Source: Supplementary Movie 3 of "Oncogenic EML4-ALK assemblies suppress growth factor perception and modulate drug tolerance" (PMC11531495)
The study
The authors use light-controlled signalling tools and live imaging in cultured human cells to test how EML4-ALK and drugs that inhibit ALK affect signalling from cell-surface growth factor receptors to the kinase ERK.

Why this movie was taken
It compares EGF responses in STE-1 cells, a lung cancer line carrying EML4-ALK variant 1, with and without an ALK inhibitor. Cells express ErkKTR, a fluorescent reporter shown in greyscale: it moves out of the nucleus into the cytoplasm when ERK activity rises and into the nucleus when it falls. There are twelve panels. Top row: no crizotinib (DMSO, 2 h beforehand); bottom row: crizotinib (ALK inhibitor, 1 µM, 2 h beforehand). Columns, left to right: EGF at 0, 0.5, 1, 5, 10 and 50 ng/ml. The printed clock (min:sec) runs from 00:00 to 30:00 over 13 frames, about 2.5 min apart if evenly spaced. The exact moment of EGF addition is not stated. A scale bar is drawn, but its length is not given.

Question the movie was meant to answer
Does the reporter's distribution between nucleus and cytoplasm change after EGF, at which doses and when, and does this differ between the two rows?

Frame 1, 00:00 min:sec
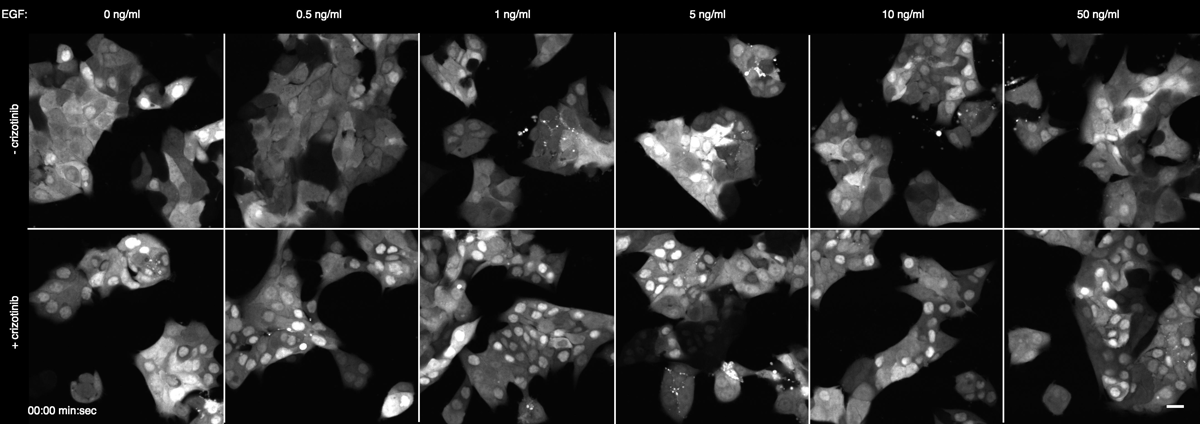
These STE-1 lung cancer cells grow as cohesive epithelial islands and carry EML4-ALK variant 1, a fusion kinase that the EML4 part oligomerises and so keeps active without ligand. In other work it forms cytoplasmic condensates that recruit adaptors such as GRB2 and drive RAS, RAF, MEK and ERK. EGF receptors at the cell surface use the same adaptors, so the fusion could either add to EGF signalling or compete with it; dosing EGF with and without crizotinib tests which. ErkKTR reports the outcome: active ERK phosphorylates it and favours nuclear export, while low ERK activity lets it accumulate in the nucleus.

At this first time point the rows already differ. Most crizotinib-treated cells hold ErkKTR in their nuclei, which stand out as bright ovals against dimmer cytoplasm at every dose, as expected if two hours of ALK inhibition has removed much of the drive to ERK. Untreated cells mostly spread the reporter evenly between the two compartments, though some nuclei are brighter, suggesting intermediate, variable ERK activity sustained by the fusion. Because the difference includes the 0 ng/ml panels, it probably reflects the drug rather than EGF. Total brightness varies with reporter expression, so only each cell's nucleus-to-cytoplasm contrast is informative.

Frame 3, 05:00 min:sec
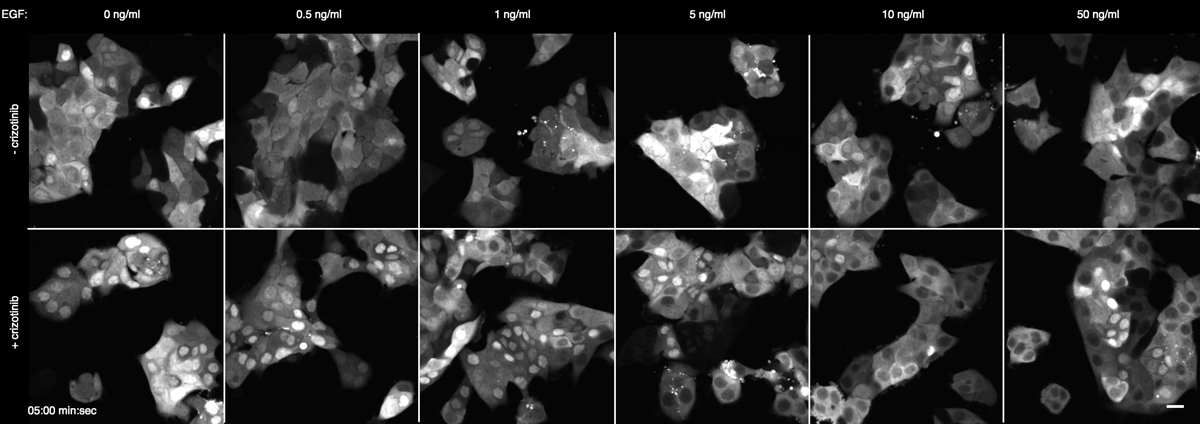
EGF has now driven ERK activation in both rows, within five minutes and in a dose-dependent way. With crizotinib at 10 ng/ml, most nuclei have gone from bright to even or dark, and the typical initially bright nucleus has dropped from about 1.6 to 1.2 times its surroundings, so ErkKTR has been exported. At 50 ng/ml the isolated clusters and outer island cells did the same, starting by 02:30. At 1 and 5 ng/ml only some cells have switched, at 0.5 ng/ml almost none, and at 0 ng/ml none, so the export is not a drift over time. Ligand-bound EGFR is probably recruiting GRB2 and SOS to activate RAS.

Cells without crizotinib respond just as early: border cells at 5 and 10 ng/ml, and one cell in the 0.5 ng/ml island, have dark nuclei by 02:30. More follow at 10 and 50 ng/ml, but many stay even. The larger shift with drug partly reflects its lower starting ERK activity; fusion-held adaptors could also be limiting untreated cells.

In the drug-treated 50 ng/ml island, a central group of strongly expressing cells still holds nuclear reporter, perhaps because receptor level or EGF access is lower there.

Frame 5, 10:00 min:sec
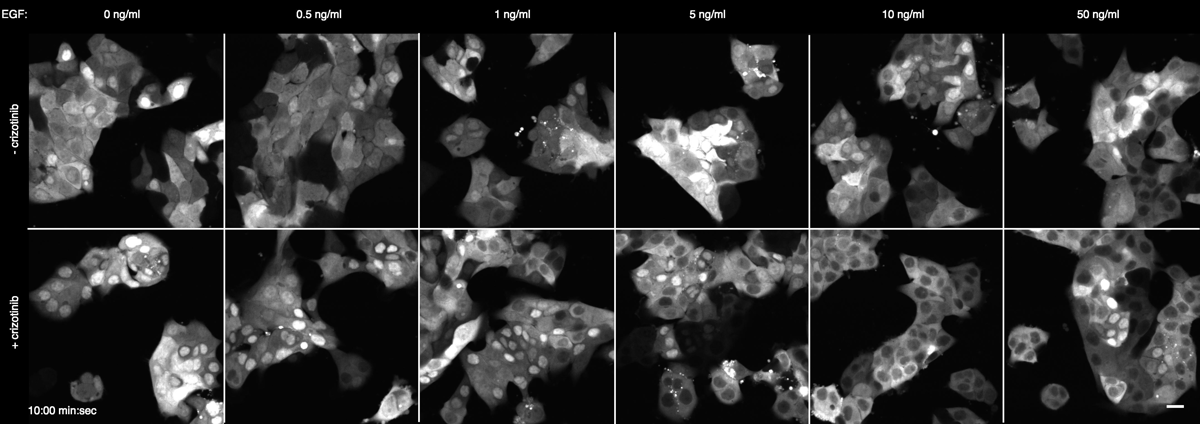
ERK activation is still spreading among drug-treated cells, while the first weak responses already fade. With crizotinib at 10 ng/ml, cells that were nuclear or even at 05:00 have now exported ErkKTR, so almost every nucleus is even or dark. At 50 ng/ml, export has moved further into the large island and its neighbouring lobe, leaving mainly the strongly expressing central group bright. Such cells export readily at 10 ng/ml, so heavy reporter expression does not by itself block the response; lower receptor level or restricted EGF access remains possible.

Lower doses with drug recruit unevenly. More nuclei are dark at 5 ng/ml, and a few border cells at 0.5 ng/ml have lost nuclear reporter. At 1 ng/ml most of the large island holds out, and an upper-cluster pair that cleared by 05:00 is starting to refill.

Without crizotinib, the 0.5 ng/ml cell that cleared by 02:30 is even again and some 5 ng/ml border cells have refilled. Most 10 and 50 ng/ml responders persist, though some at 10 are paling. Receptor internalisation, EGF depletion or negative feedback could be limiting these weak responses within minutes. Both 0 ng/ml panels remain essentially unchanged.

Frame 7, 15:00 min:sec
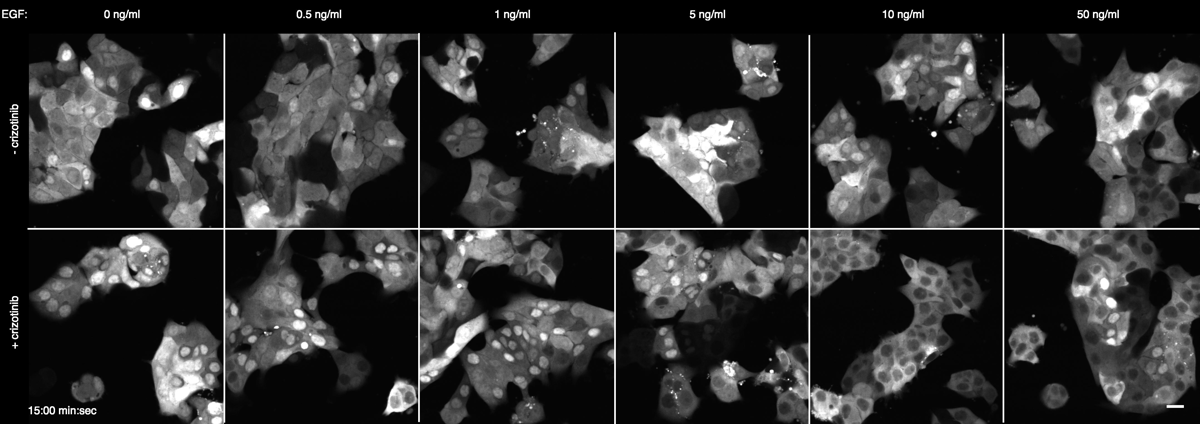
ERK activity is now falling in many cells, so the response is transient in most untreated cells and at weak doses with drug, but sustained where EGF is strong and ALK is blocked. Without crizotinib, several 10 ng/ml responders have re-imported ErkKTR since 10:00 or are doing so, most 5 ng/ml border cells are even, and the small isolated clusters at 50 ng/ml are returning towards even; the lower 50 ng/ml island keeps its dark nuclei. With crizotinib at 1 ng/ml, the upper-cluster pair and several briefly cleared cells in the large island have refilled, and a border pair at 5 ng/ml is following. Receptor internalisation, EGF depletion and ERK feedback onto SOS and RAF could each explain this; the movie cannot separate them.

Other drug-treated cells are still switching on. At 0.5 ng/ml two nuclei inside the island have turned dark since 10:00, and the bright border pair has cleared further. At 50 ng/ml one or two cells of the bright central group have lost their nuclear reporter, so that interior is late rather than unresponsive. At 10 ng/ml nearly every nucleus remains even or dark. With neither drug nor EGF, one cell is slowly darkening its nucleus, so some activation is spontaneous.

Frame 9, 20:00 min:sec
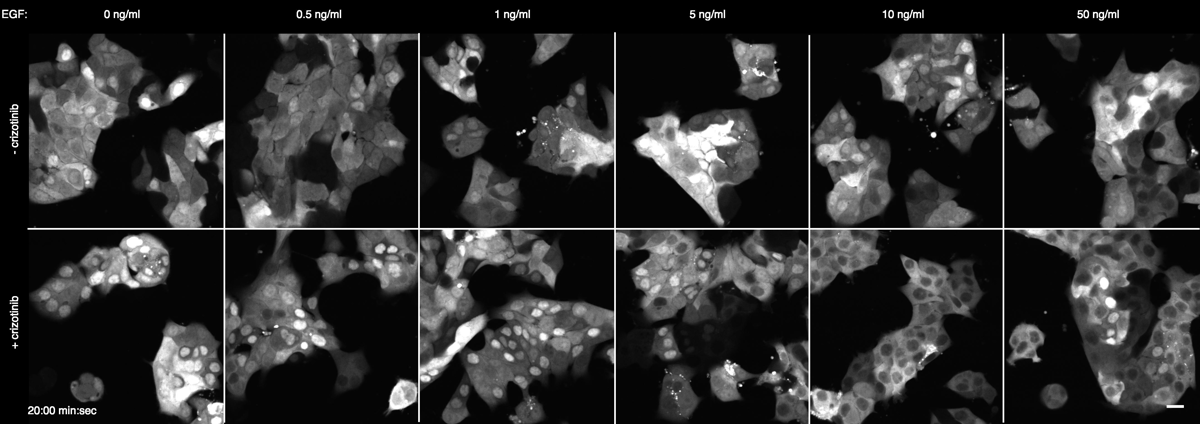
Weak responses continue to switch off while strong ones hold. At 0.5 ng/ml with crizotinib, the bright border pair that had cleared its nuclei by 15:00 refills them with ErkKTR in two steps, and they look nearly even by 20:00. The outer cells of the 1 ng/ml upper cluster and the border pair at 5 ng/ml have also become even. Return within minutes is compatible with phosphatases dephosphorylating the reporter once ERK activity drops, allowing re-import. Dose alone does not set duration, though: the two interior nuclei at 0.5 ng/ml have darkened further.

At 10 ng/ml with drug, and in the margins and small clusters at 50 ng/ml, most nuclei stay even or dark, so receptor signalling there still outweighs feedback. Cells at 5 ng/ml remain mixed, and one bright interior nucleus fades to even after 17:30. A few nuclei in the 50 ng/ml centre are still bright.

Without crizotinib, a last conspicuous 5 ng/ml border responder and a strong 10 ng/ml one have refilled, while the lower 50 ng/ml group keeps dark nuclei. One cell with neither drug nor EGF now has a clearly dark nucleus, probably a spontaneous pulse. Drug-treated cells at 0 ng/ml remain nuclear, arguing against drug washout.

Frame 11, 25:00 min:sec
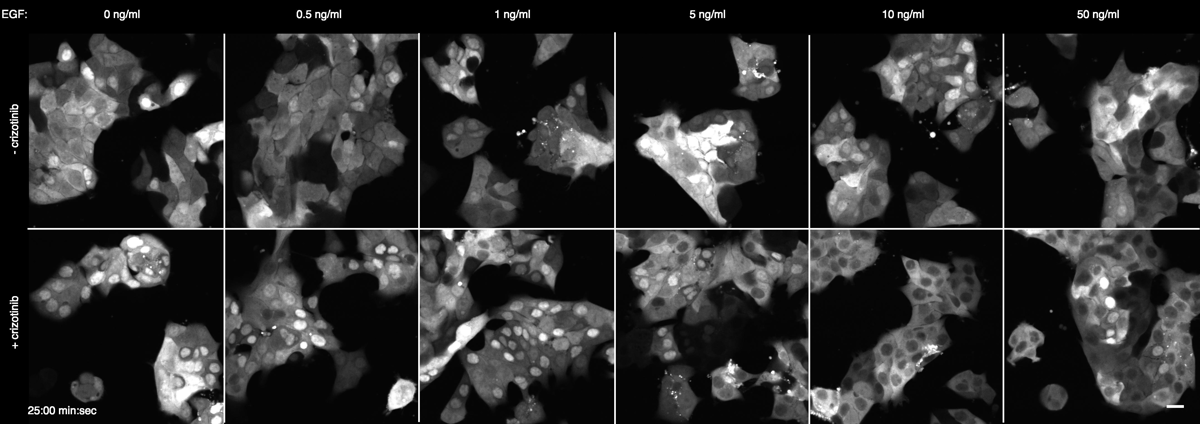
Some cells now activate ERK a second time. With crizotinib at 1 ng/ml, the upper-cluster pair that exported ErkKTR by 05:00 and refilled by 15:00 clears its nuclei again between 22:30 and 25:00. A border pair at 5 ng/ml, even from 17:30 to 22:30, also darkens again, more weakly. The loss of signal was therefore reversible, and EGF or locally released ligand must still be acting, which fits ERK-to-SOS feedback that relaxes better than permanent receptor loss. In earlier work on other cells, ERK fires in bursts at low EGF, pulses at intermediate doses and stays mostly on at high doses (PMC5206726); the drug-treated row resembles that order.

Other weak responders stay off. A border cell in the same 1 ng/ml cluster now has a distinctly bright nucleus, and the 0.5 ng/ml border pair has not switched back on, although two interior nuclei there remain dark. At 10 ng/ml with drug nearly every nucleus still excludes or evens out ErkKTR, at least twenty minutes after the first cells switched.

Without crizotinib, the lower 50 ng/ml responders persist and some strongly expressing island cells have slowly gained dark nuclei, while most cells at 10 ng/ml are even or nuclear. The single 0 ng/ml pulse is over.

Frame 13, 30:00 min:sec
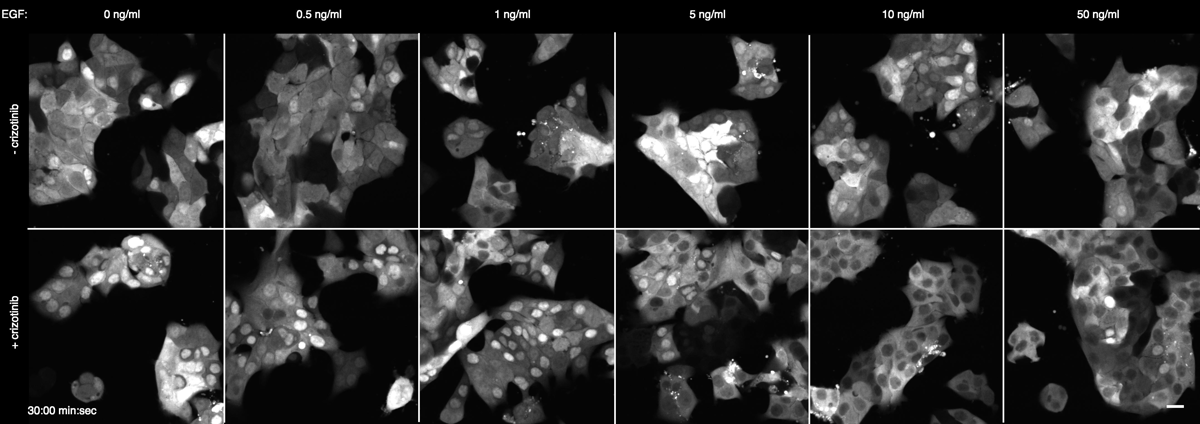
Single cells, and one whole cluster, switch ERK on late. Without drug at 1 ng/ml, at least four neighbouring cells clear their nuclei almost together: one is darkening at 27:30 and the others have followed by 30:00. A thin cell among them has turned granular and ragged over the same minutes, so damage or ligand shed locally may have triggered them; EGFR ligands do spread ERK activation between cells in another epithelium (PMC8548211). With crizotinib at 5 ng/ml, a cell in the middle of the upper island, roughly even at 25:00, has a dark nucleus by 30:00, while bright-nucleus neighbours stay off. The 1 ng/ml pair that fired again is still dark, and another bright nucleus in the 50 ng/ml centre has emptied, leaving only a few.

Nearly all drug-treated cells at 10 ng/ml keep nuclei even or dark, whereas most untreated cells at that dose are even or nuclear. A lower starting ERK activity cannot by itself explain this stronger end state. ALK inhibition has probably freed adaptors such as GRB2 for EGFR or relaxed feedback, though the movie shows neither. The drug-treated 0 ng/ml cells have held nuclear reporter throughout, tying the large responses to EGF.

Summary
In STE-1 cells, oligomerised EML4-ALK is known to drive RAS–ERK signalling without ligand, using adaptors that EGFR also needs. At 00:00, untreated cells mostly spread ErkKTR evenly, suggesting intermediate ERK activity, whereas crizotinib-treated cells held it in their nuclei, consistent with lost fusion drive. EGF then activated ERK, and reporter export began by 02:30 in both rows. In drug-treated cells at 10 ng/ml, nuclei that began about 1.6 times brighter than their surroundings were typically level with them by 10:00, many of them dark, and stayed so to 30:00. At 50 ng/ml export spread inward and left a shrinking bright-nucleus group. Cells at 5 ng/ml stayed mixed. Many responders at 1 ng/ml and some at 0.5 and 5 ng/ml re-imported ErkKTR within about 10 to 15 minutes; a few cells then fired again around 25:00, and two interior cells at 0.5 ng/ml stayed on. Untreated cells also responded, but most 5 and 10 ng/ml responders had refilled by about 20:00, whereas a group at 50 ng/ml persisted. Drug-treated cells at 0 ng/ml stayed nuclear; one untreated 0 ng/ml cell pulsed between about 12:30 and 25:00.

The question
ErkKTR does leave nuclei after EGF, depending on dose and drug. With crizotinib, export is nearly complete and sustained at 10 ng/ml, extensive but slower to finish at 50, mixed at 5, and sparse and mostly transient at 0.5–1. Without it, export reaches only subsets at 5 to 50 ng/ml and lasts mainly at 50, with isolated cells at lower doses. The rows differ at 00:00 (baseline), at 10:00 (response) and from 15:00 (persistence). The movie answers clearly that ALK inhibition permits a larger, more sustained response at 10 ng/ml. It answers only partly for threshold and timing, because EGF addition is untimed, and each condition has one field with cells that sometimes fire without added EGF. It does not show the mechanism, including whether adaptors are released.

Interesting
First, a central group in the drug-treated 50 ng/ml island keeps bright nuclei while margins respond, but its cells empty one by one, some as late as 27:30–30:00. Tight junctions may slow EGF access to basolateral EGFR, or these cells may express less receptor. The delay is clear in this field, its cause uncertain. Labelled EGF, EGFR staining and brief calcium removal to open junctions would test this.

Second, weak responses pulse. With drug at 1 ng/ml, a pair of cells exports by 05:00, refills by 15:00 and exports again by 25:00; a 5 ng/ml pair does so more weakly. This favours reversible feedback over permanent receptor loss, though newly shed ligand could also contribute. I am confident of the events but not of their generality. Replenishing EGF by flow while blocking ligand shedding would separate these.

Third, at least four untreated neighbours at 1 ng/ml switch on together between 27:30 and 30:00, as a thin cell among them becomes ragged. A locally released ligand or cell damage could synchronise them; coincidence cannot be excluded from one event. Faster imaging with a death marker and inhibitors of EGFR or of ligand-shedding metalloproteases would distinguish these.

